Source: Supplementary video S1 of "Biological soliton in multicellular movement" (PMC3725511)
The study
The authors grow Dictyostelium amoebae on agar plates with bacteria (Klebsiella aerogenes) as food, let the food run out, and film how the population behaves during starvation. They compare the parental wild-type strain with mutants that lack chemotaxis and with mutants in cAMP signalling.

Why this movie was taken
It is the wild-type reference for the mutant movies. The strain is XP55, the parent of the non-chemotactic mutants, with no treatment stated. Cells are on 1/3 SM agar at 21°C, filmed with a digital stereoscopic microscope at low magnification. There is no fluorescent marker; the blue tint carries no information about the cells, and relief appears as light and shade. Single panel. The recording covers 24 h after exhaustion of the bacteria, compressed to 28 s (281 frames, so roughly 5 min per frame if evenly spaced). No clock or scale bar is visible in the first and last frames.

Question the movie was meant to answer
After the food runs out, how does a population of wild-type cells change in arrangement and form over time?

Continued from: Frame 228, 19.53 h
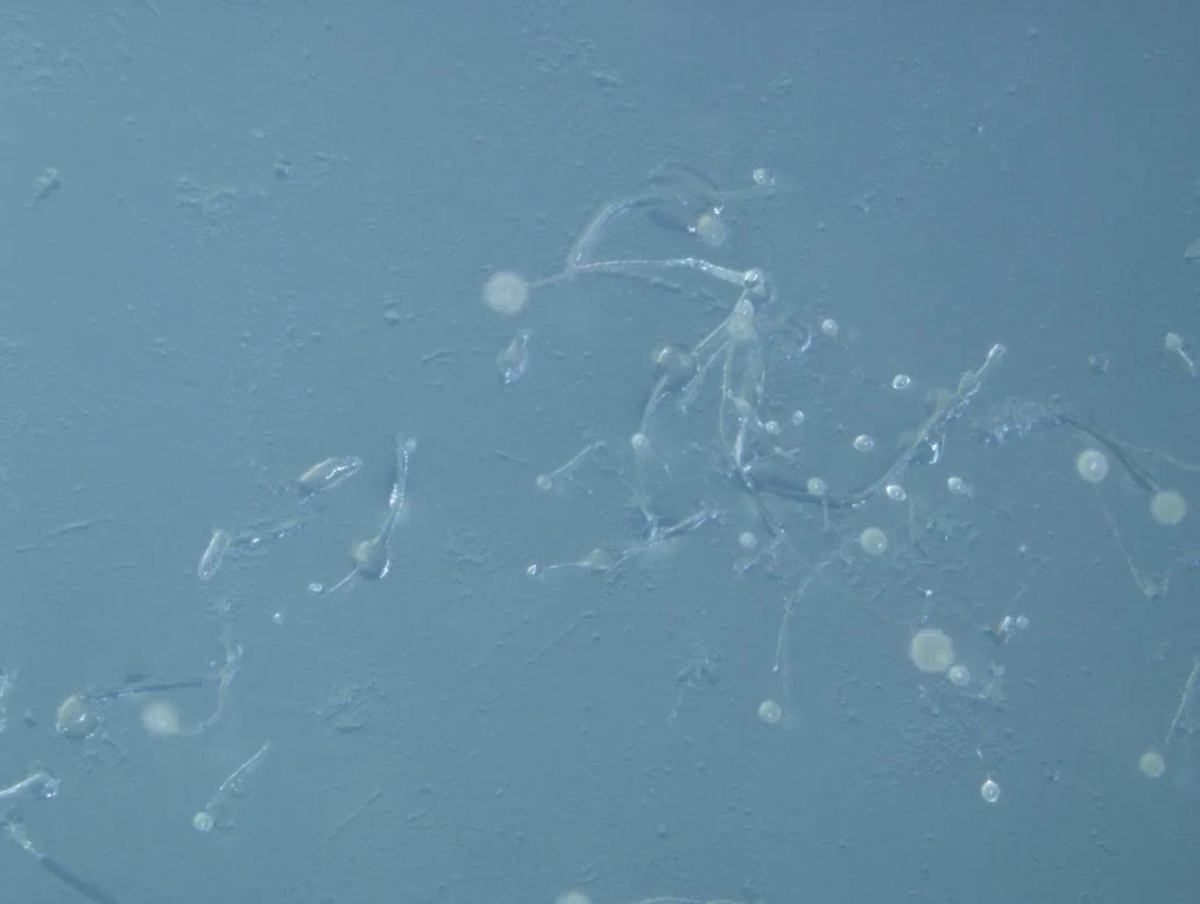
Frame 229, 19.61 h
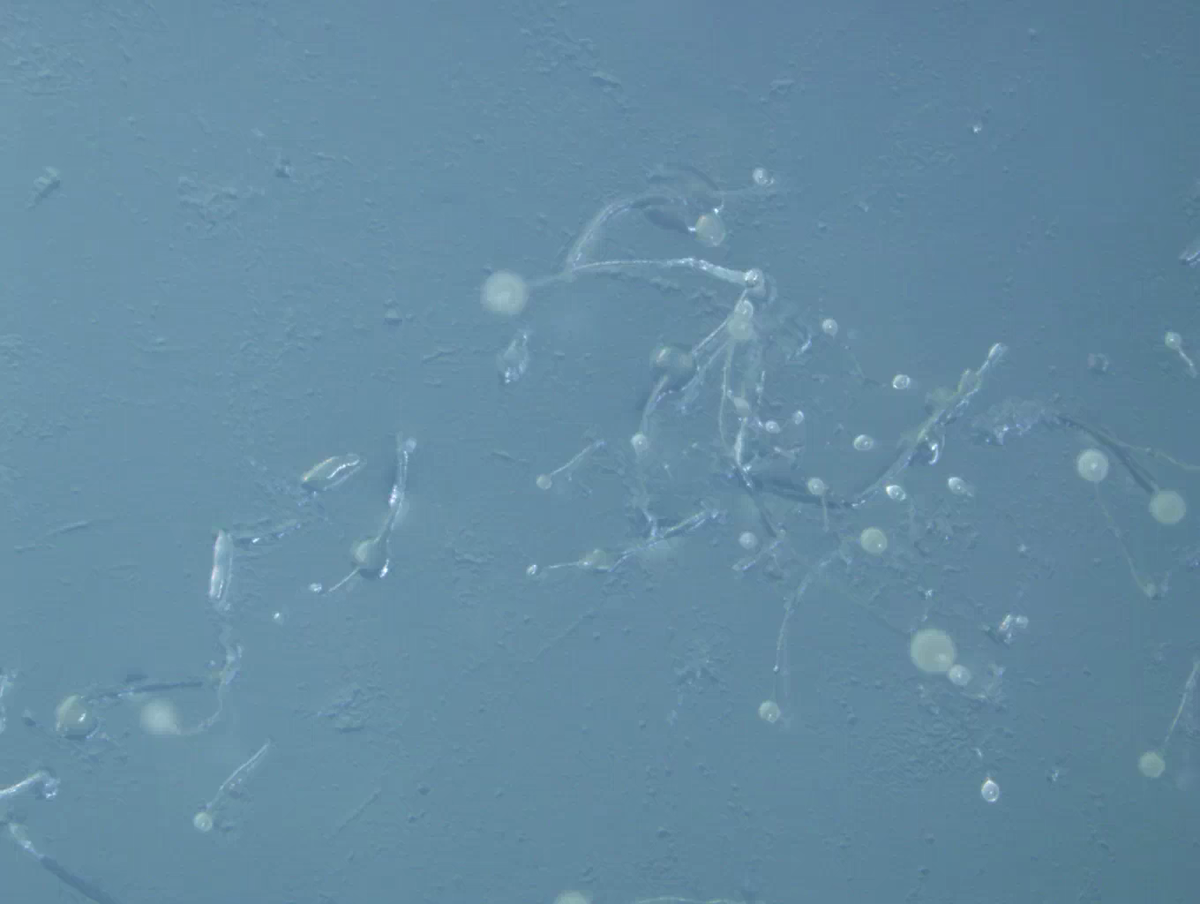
The front half of the divided slug is still a motile, steerable body and has not committed to culmination. In about five minutes its free end swings toward the lower prong structures and the body lengthens, while the end joined to its trail stays almost in place. So rapid a change is more than steady crawling would give. The slug probably had its front lifted off the agar and laid it down in a new direction, which would also make it look longer from above, though true extension could contribute. In other work, slugs often raise and wave the tip, which leads the cells behind it; whether it does so by pulses of cAMP is disputed (PMC6345914).

Its sibling keeps its place and elongated form, so the two bodies appear to act independently, consistent with separate organisers. Most heads and the swellings partway along prongs do not change measurably, as expected if stalk building and spore ascent are slow over five minutes.

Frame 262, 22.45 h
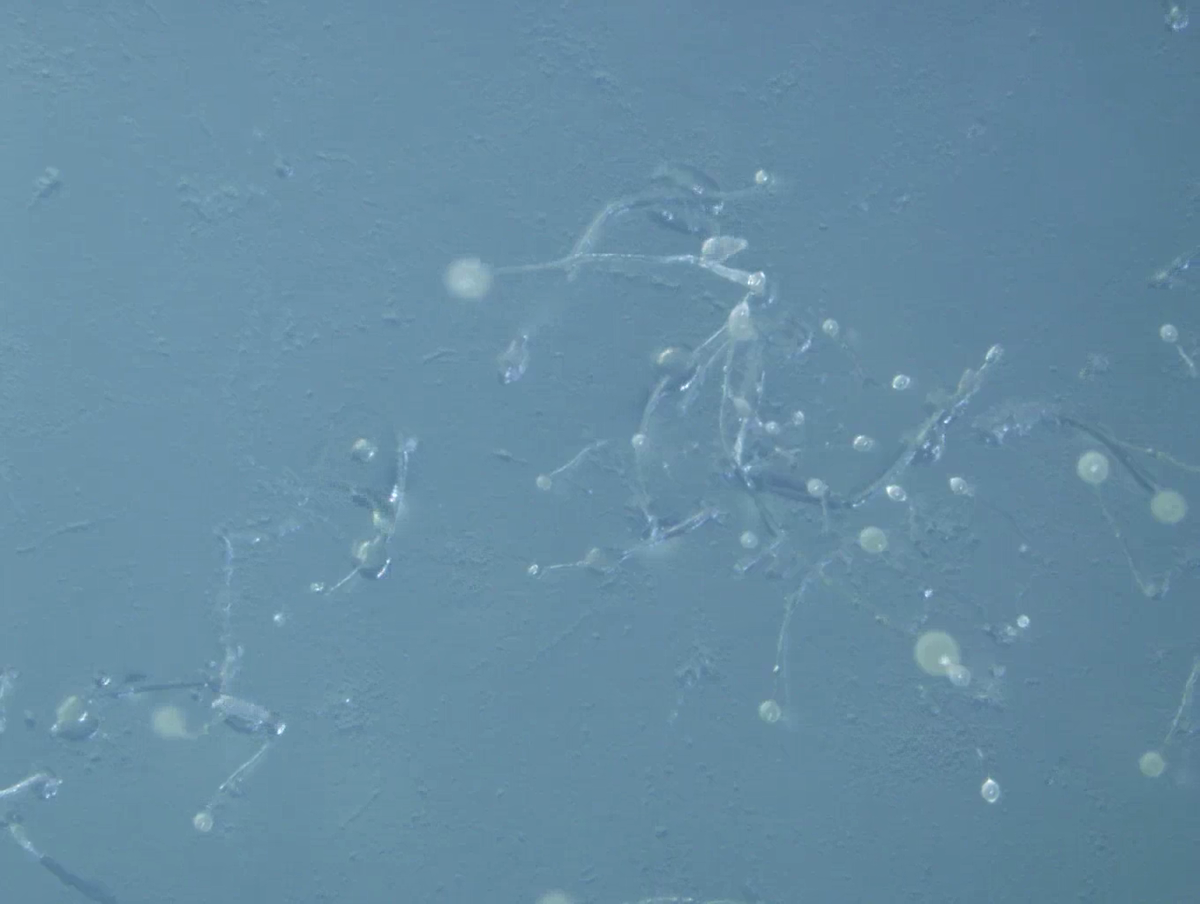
Both halves of the divided slug are still motile, but they behave differently, which supports separate organisers. The half nearer the lower prongs stretches by 20.13 h, pulls its rear forward by 20.56 h and leaves a collapsed trail. It then slows and turns beyond the prong junction, and by 22.45 h is a stout body edging back from its glinting end.

Its sibling extends, then doubles back into a hook and horseshoe by 20.99 h. By 22.02 h one part has crawled to the neighbouring prong while a small remainder rounds up behind, so it has probably divided again. In other work, cells far from a tip can escape its inhibition and make a new one; adhesion to the curved sheath could also have stranded them.

The head beside the old centre moves outward until about 20.8 h and then stops, so its stalk building has probably ended. Near its anchor the compact mass left by the broad swelling turns ragged, reaches across to this head's stalk between 21.25 and 21.33 h and draws itself over by about 21.7 h. As it lands, the still head starts to swing sideways and continues until about 22.4 h, so the load probably bends the stalk. The mass then raises a pointed end and swings it, more like a tipped slug than a spore head, although it may first have toppled. Most other heads are settled, and several prong swellings still look stalled.

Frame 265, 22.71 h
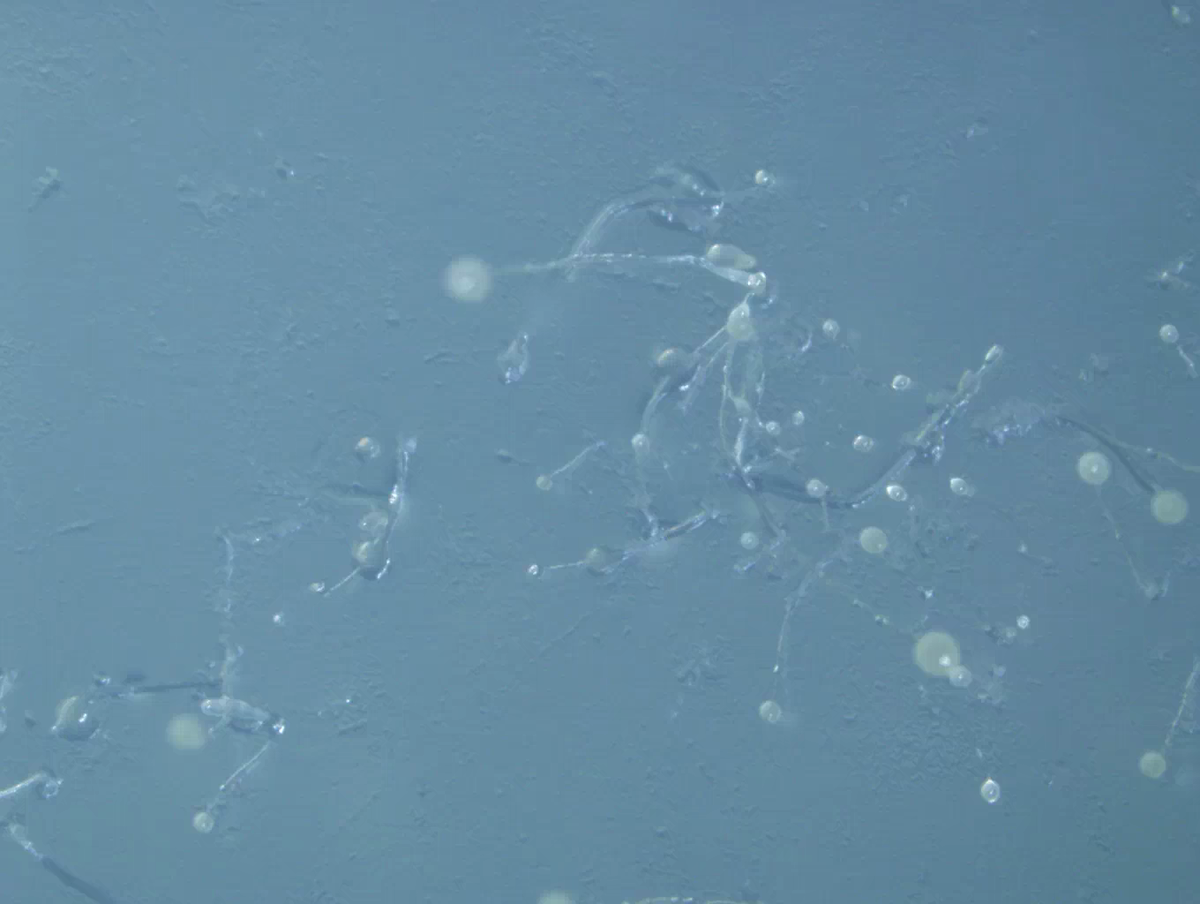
The population is mostly settled, with the last changes confined to late or displaced bodies, and these are still active. On the neighbouring prong, a part of the divided slug that looked ragged at 22.45 h draws up by 22.71 h into a pale lump beside a larger swelling. It could be a slug raising or bunching its front, or cells pausing before culmination; its form alone cannot tell. Its stout sibling smooths and pushes its front out past the prong junction, away from its glinting end, so it is crawling back the way it came.

A pale head near that sibling shifts steadily toward it and sharpens, probably because its stalk bends or sinks, bringing the head nearer the focal plane. The slug's front is passing close to the base of that stalk and may be moving it.

The head beside the old centre no longer moves measurably, so its stalk has settled after being deflected. The mass that crossed onto that stalk swings its pointed end round and lies down along it as a smooth oval. It remains one cohesive body, and such turning fits an active tip better than passive rounding, though sagging could contribute.

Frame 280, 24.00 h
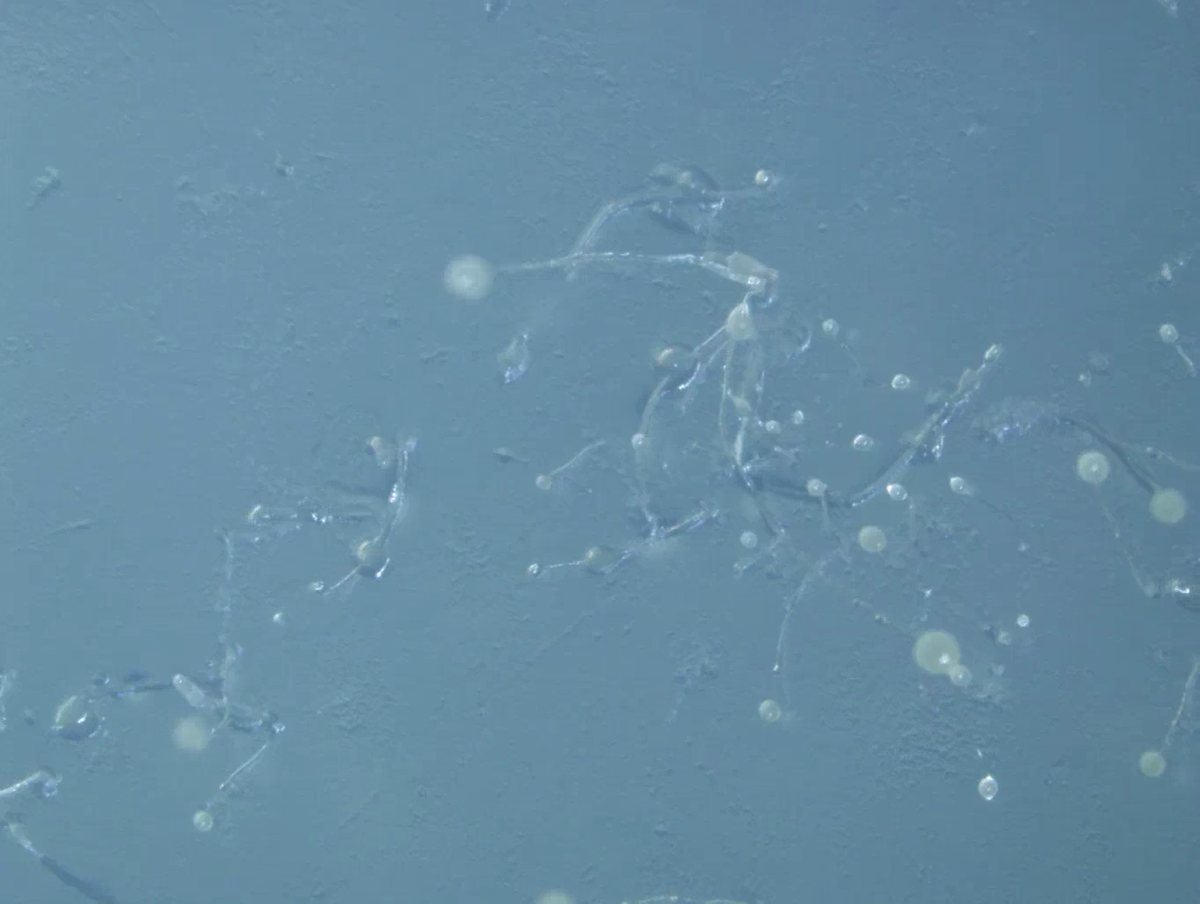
The last slug cells are still migrating while nearly all other groups stay as settled fruiting bodies. The pale lump on the prong was probably a raised or bunched slug: by 22.88 h it lies out as a slender body, then crawls back toward its old track, leaving a glinting trail by 24.00 h. Its stout sibling keeps crawling back; its front turns aside from about 23.2 h and its rear leaves a collapsed trail. The small remainder between them also changes shape late. Small, repeatedly split slugs thus remain motile, perhaps because culmination signals vary locally.

The mass on the stalk near the old centre creeps toward the stalk's base, flattening and leaving a thin film behind it. It is probably a weak slug that is shedding cells, though sliding or spreading in surface water is possible. The large heads hold size and position, as expected of finished spore masses.

Over 24 h, this wild-type population went from a dispersed carpet through streams, mounds and slugs to mostly fruiting bodies, with marked asynchrony between groups.

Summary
Starving Dictyostelium amoebae stop growing and turn from single feeders into a multicellular body. In other work, relayed cAMP guides them together, adhesion holds them in streams, and a tip organises each group; no molecule is visible here. The amoebae stayed a dispersed carpet for about the first hour; one patch then roughened from about 1.1 h, clearly by 2 h, and gave converging streams by 3.87 h. Streaming crossed most of the field by 4.90 h, while some swellings compacted locally into mounds. Streams fused, switched centres and broke into separate groups through 6.88 h, when the lagging carpet was also joining. Mounds raised lobes and fingers from about 8 h, the last big trunk drained by about 11 h, and slugs were travelling by 12.65 h. Culmination was clear by 17.12 h, with pale heads on thin stalks. Most fruiting bodies had settled by 22.71 h, yet a few small slugs from one divided parent still crawled at 24 h.

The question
The movie clearly answers how arrangement and form change. A continuous carpet (0.00 h) becomes branching streams (3.87–4.90 h), then fragmented groups and mounds (6.88 h), fingers and slugs (9.63–12.65 h), and mostly stalked fruiting bodies (17.12–24.00 h). The sequence is not synchronous: neighbouring groups occupy different stages, and some bodies stall or keep migrating. The movie only partly answers how this happens. Converging streams fit chemotaxis to cAMP, but waves, single-cell paths and cell types are not resolved. The mutant movies add support: in the acaA-null one the carpet only smooths over 24 h, with no streams or mounds, and non-chemotactic KI-5 forms heaps and ridges but no streams or stalked bodies. Times assume evenly spaced frames, and one field cannot show how variable the timing is.

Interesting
First, the streams broke into many clumps at their inner ends (4.90–6.88 h), and even small clumps formed fingers and heads. Size control by counting factor, which breaks streams in other work (PMC6592521), or weak adhesion could explain this. The breakup is certain, the cause is not; compare counting-factor mutants and altered adhesion or cell density.

Second, some swellings compacted into mounds without obvious streams while neighbours streamed (3.87 h), and several became rings. Swellings in the acaA-null movie only flatten, so compaction probably needs cAMP made by this enzyme. Dense heaps may aggregate by local contraction, and rotating cells could make the rings. I am fairly sure of the forms but not the mechanism; a cAMP reporter and sparsely labelled cells, filmed every few seconds, would test both.

Third, one slug divided at about 18.4 h after its front bunched up beside a prong, and its offspring still migrated at 24 h beside finished fruiting bodies. Lost tip inhibition or the obstacle could cause splitting, and small size or local ammonia or moisture could delay culmination. This is one lineage, so confidence is low; cut slugs to set sizes and vary humidity or ammonia, with a prestalk reporter.

